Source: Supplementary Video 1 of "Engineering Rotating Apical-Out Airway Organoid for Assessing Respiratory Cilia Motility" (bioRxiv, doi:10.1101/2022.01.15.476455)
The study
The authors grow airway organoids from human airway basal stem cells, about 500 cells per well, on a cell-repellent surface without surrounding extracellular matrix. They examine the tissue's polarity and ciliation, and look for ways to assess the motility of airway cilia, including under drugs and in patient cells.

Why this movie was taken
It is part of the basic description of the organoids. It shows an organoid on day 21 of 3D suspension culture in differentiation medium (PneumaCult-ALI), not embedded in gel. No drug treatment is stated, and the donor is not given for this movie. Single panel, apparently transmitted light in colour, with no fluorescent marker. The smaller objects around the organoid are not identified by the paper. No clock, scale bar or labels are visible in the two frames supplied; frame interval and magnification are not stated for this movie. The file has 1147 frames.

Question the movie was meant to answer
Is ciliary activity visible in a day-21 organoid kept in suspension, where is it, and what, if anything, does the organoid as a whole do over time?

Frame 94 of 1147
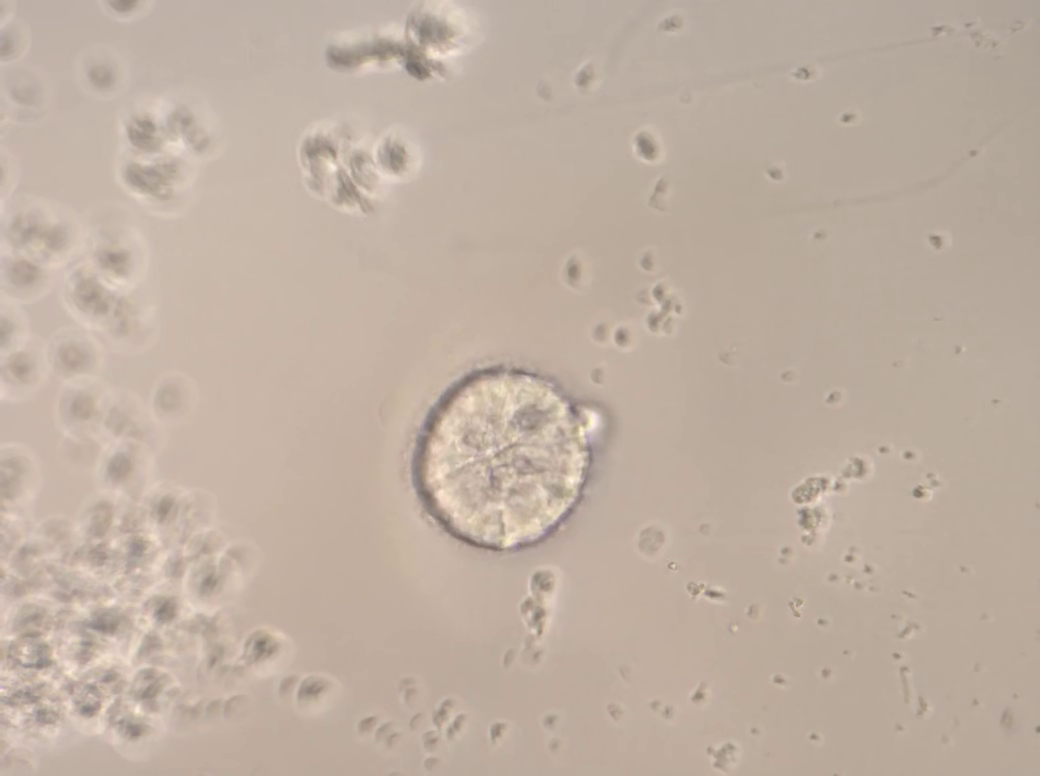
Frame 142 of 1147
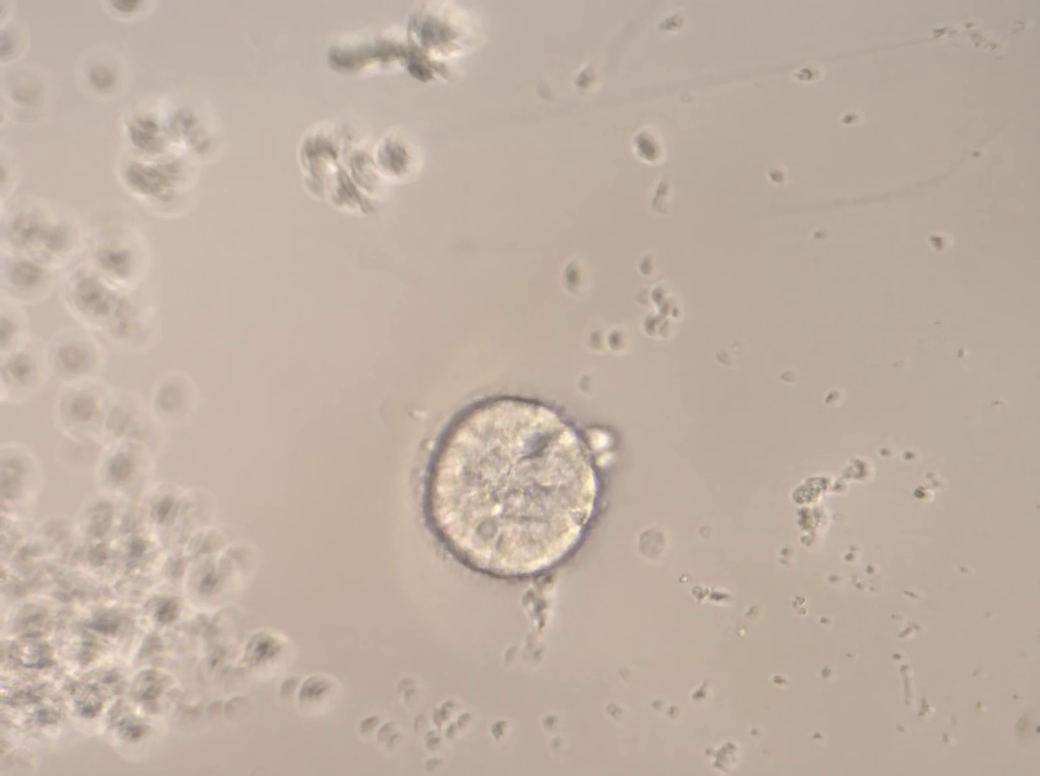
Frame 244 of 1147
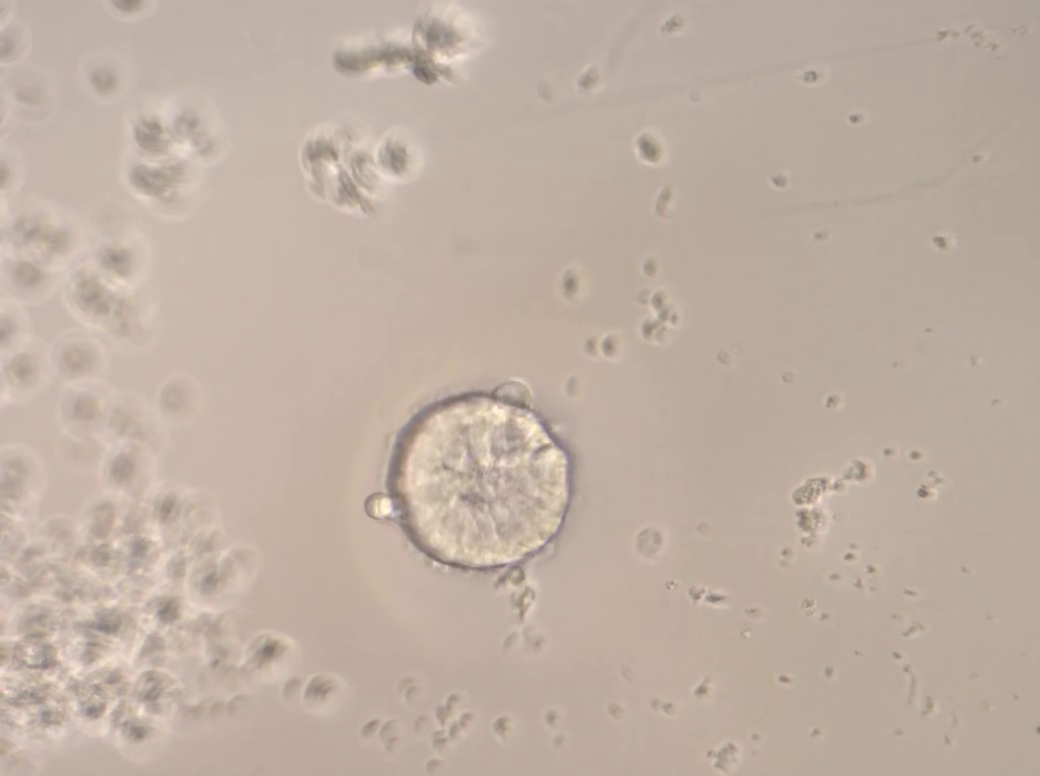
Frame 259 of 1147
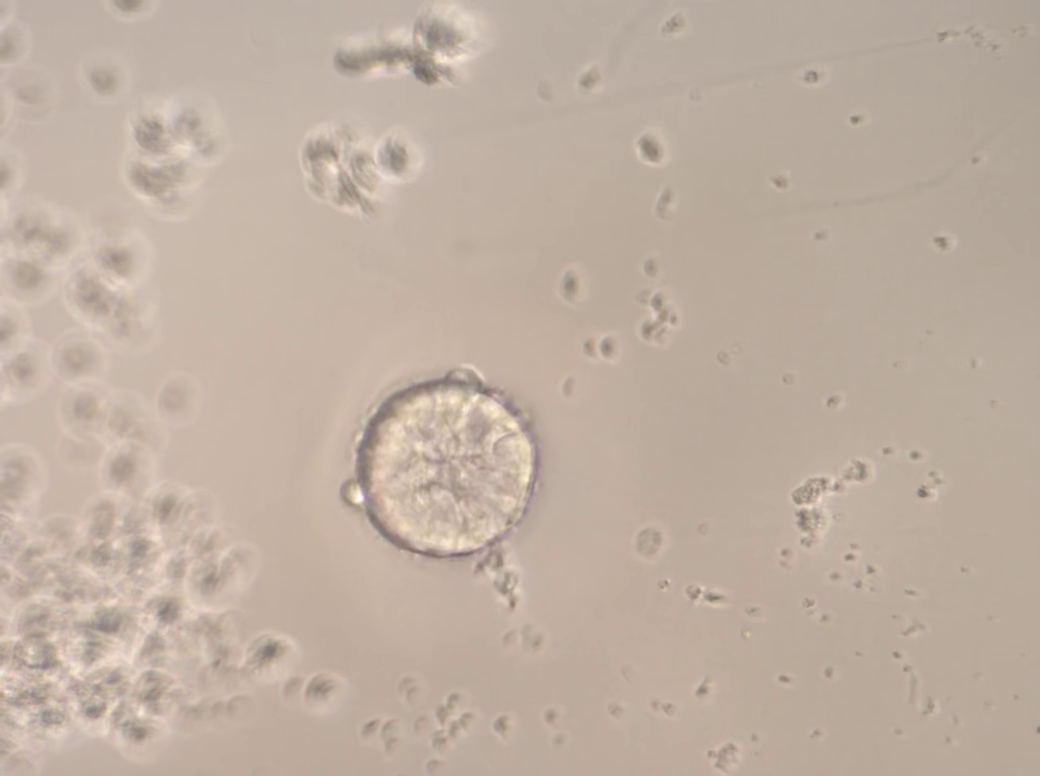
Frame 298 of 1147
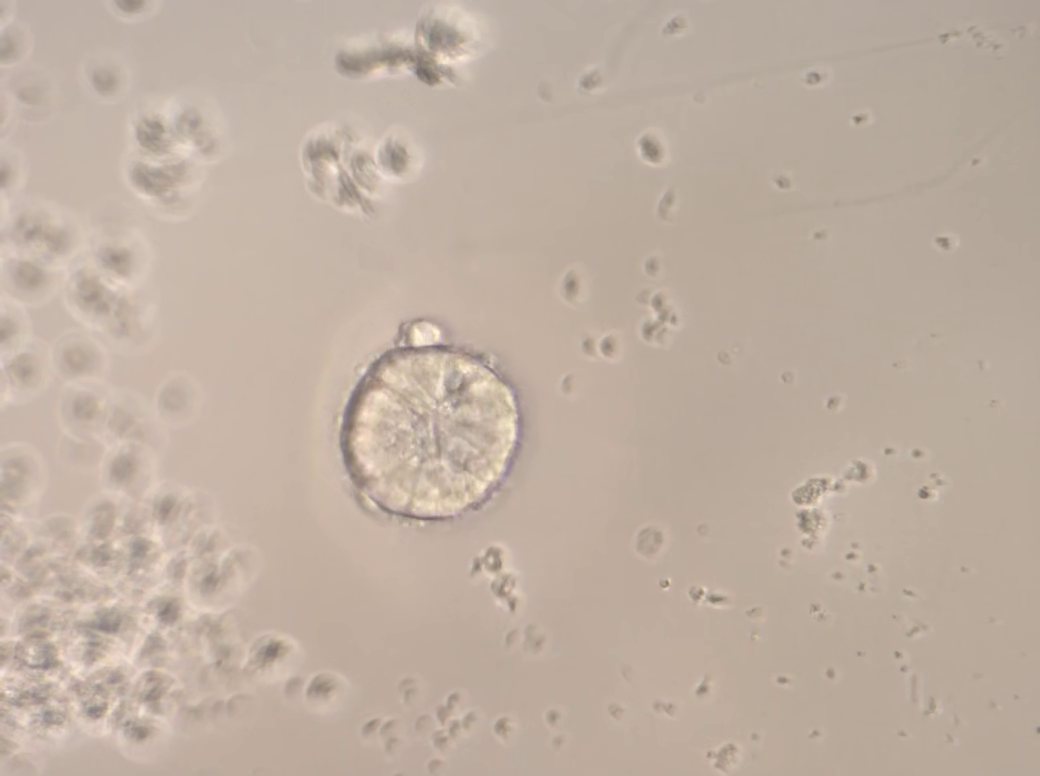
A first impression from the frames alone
The organoid passes through the same ordered series of orientations twice, about 590-620 frames apart. Seen: frames 131-164 (bright pair on one flank, dark spot beside it, oval body inside the opposite side) match 721-754. Frames 230-244 (second body on the far rim, notch or crease near the first pair) match 819-852. Frame 298 (pair in full profile, central line) matches 901. Frame 328 (dark wedge at the rim, far body re-emerging) matches 950, 361 matches 983, and 436 matches about 1048. The second series looks like the first turned about 30-45 degrees clockwise in the image plane. Inference: the notes treat rolls, tilt reversals and spin reversals as separate erratic events, but most can be one persistent rotation about a tilted, slowly precessing body axis. The apparent reversals near 784, 877, 955 and 1099 would then be projections of landmarks crossing the near or far side. This suggests a stable net ciliary torque rather than one that keeps switching.

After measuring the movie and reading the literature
One floating airway organoid repeats its tumble once
In the one movie available, a free-floating, cilia-covered airway organoid whose movement its authors call random goes through the same uneven tumble almost twice, the second time turned about 40 degrees clockwise, with its drift direction turned by a similar angle.

What follows rests on one organoid, one movie and one repeat. No second suspension movie, perturbation or clock exists, and no 3D rotation could be fitted; the cause is untested.

A day-21 airway organoid floating without gel rolls, turns and drifts. The authors call this random movement and use Matrigel to obtain stable rotation. The first reader noticed the same views returning. They do. Comparing every frame with every other at all in-plane angles gives one band at a lag of about 616 frames, starting at frame 1; 292 of 319 testable frames match above 0.45, against a 99th percentile of 0.27 off the band and 0.28 for mirror images. The second pass is turned about 39 degrees clockwise, drifting from 32 to 47. The ring of attached bodies, separate pixels, gives the same lag and 40 degrees. Outline radius repeats (r=0.94), and travel velocity repeats with correlation 0.91 and a turn of 43.5 degrees, where shifted pairings reach 0.41 and phase-randomised ones 0.74. Debris and position differ between passes, so the video is not looped.

The repeat is not exact. Whole paths overlap only roughly, and the second slow phase turns about 10 degrees where the first turns about 4 in the same time.

The interpretation is partly supported. Progress through the views is mostly one-way: outside the slow phase only 74 of 1761 directional windows run backward. Large spin reversals do not repeat; of 100 strongly turning matched frames, 97 are counter-clockwise in both cycles and none clockwise in both. Both points favour a persistent drive. Against a single steady rotation, the rate is very uneven, both slow phases turn gently the other way, and a shallow back-and-forth may occur around frames 400-520.

The reading I prefer is mostly stable ciliary forcing fixed in the body, plus some effect of which side is down: floor contact, uneven weight or attached bodies. The first part is well supported; the second is inference. One gel-embedded organoid also recurs, every 38 frames or so for six turns, more evenly and with almost no turn per cycle. That comparison is one against one, so gel as the cause is only suggested.

The source does not report the repeat in the text and figures opened. The nearest paper opened describes loop-de-loop paths of airway spheroids on flat wells, so turning, repeating paths are known. What remains new is one recorded return of an ordered sequence of 3D views, linked to travel velocity.

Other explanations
(1) Random, time-varying ciliary torque ('random' in the paper): against, the ordered repeat beyond shift and surrogate nulls; for, only one repeat, a drifting turn angle and a different slow-phase spin. About 0.1 as dominant cause; as a minor addition, likely.
(2) Steady rotation about one tilted, slowly precessing axis, reversals only projected (first reader): for, no large spin reversal repeats (0 of 100 matched frames clockwise in both) and the sequence is largely one-way; against the strict form, the very uneven rate and the clockwise turn in both slow phases. About 0.3 in loose form; not separable from the best explanation without a 3D fit.
(3) Convection or stage drift turning the body: against, background drift is about 10-40 px over the movie against speeds up to ~2 px/frame, and nearby debris is not carried round. About 0.03.
(4) Looped or spliced video: against, checks. Below 0.01.
(5) Chance resemblance of a radially symmetric body: against, off-band and mirror controls. Below 0.01.
(6) Debris contact causing the slow phase: the slow phase starts near 400, before contact at about 590-700, and recurs elsewhere. About 0.05.

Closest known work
Nearest, opened: PMC12467051 (AggreBots; passages). Airway stem-cell spheroids on a flat well, most showing 'a progressing spiral motion akin to a loop-de-loop'. Same: a repeating, turned path. Left as new: the same ordered set of 3D views returning with a roughly fixed turn, tied to travel velocity, with a recurrent slow phase, in one organoid.
PMC10811512 (Anthrobots; opened, passages): circling is the most persistent mode (92.1% per 30 s step); plate orientation named as a possible source of small movement. Trajectory classes, no orientation sequence in the passages read.
PMC7616083 (choanoflagellate colonies; opened, passages): stochastic helices with oscillating velocity correlation; different organism, free-swimming.
PMC8187229, PMC10300678 and PMC12198726: abstracts only; modelled helical swimming and wall or gravity effects.

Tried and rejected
My earlier statement that the spin reversal recurs is withdrawn: 0 of 100 strong matched frames are clockwise in both cycles. My earlier statement that nothing is retraced is narrowed: 74 of 1761 windows run backward outside the slow phase and 971 windows inside it, with a shallow return there. The turn per cycle is 'roughly fixed', not constant.
First centre track merged debris and attached bodies and gave a false break at 590. Interior flow as a roll meter rejected: depth unknown, correlation falls to about 0.5 in fast phases; its translation does not follow centre velocity (0.12), so simple rolling is unsupported. Whole-path overlay poor. A multiprocessing script gave no output. Searches found nothing closer.

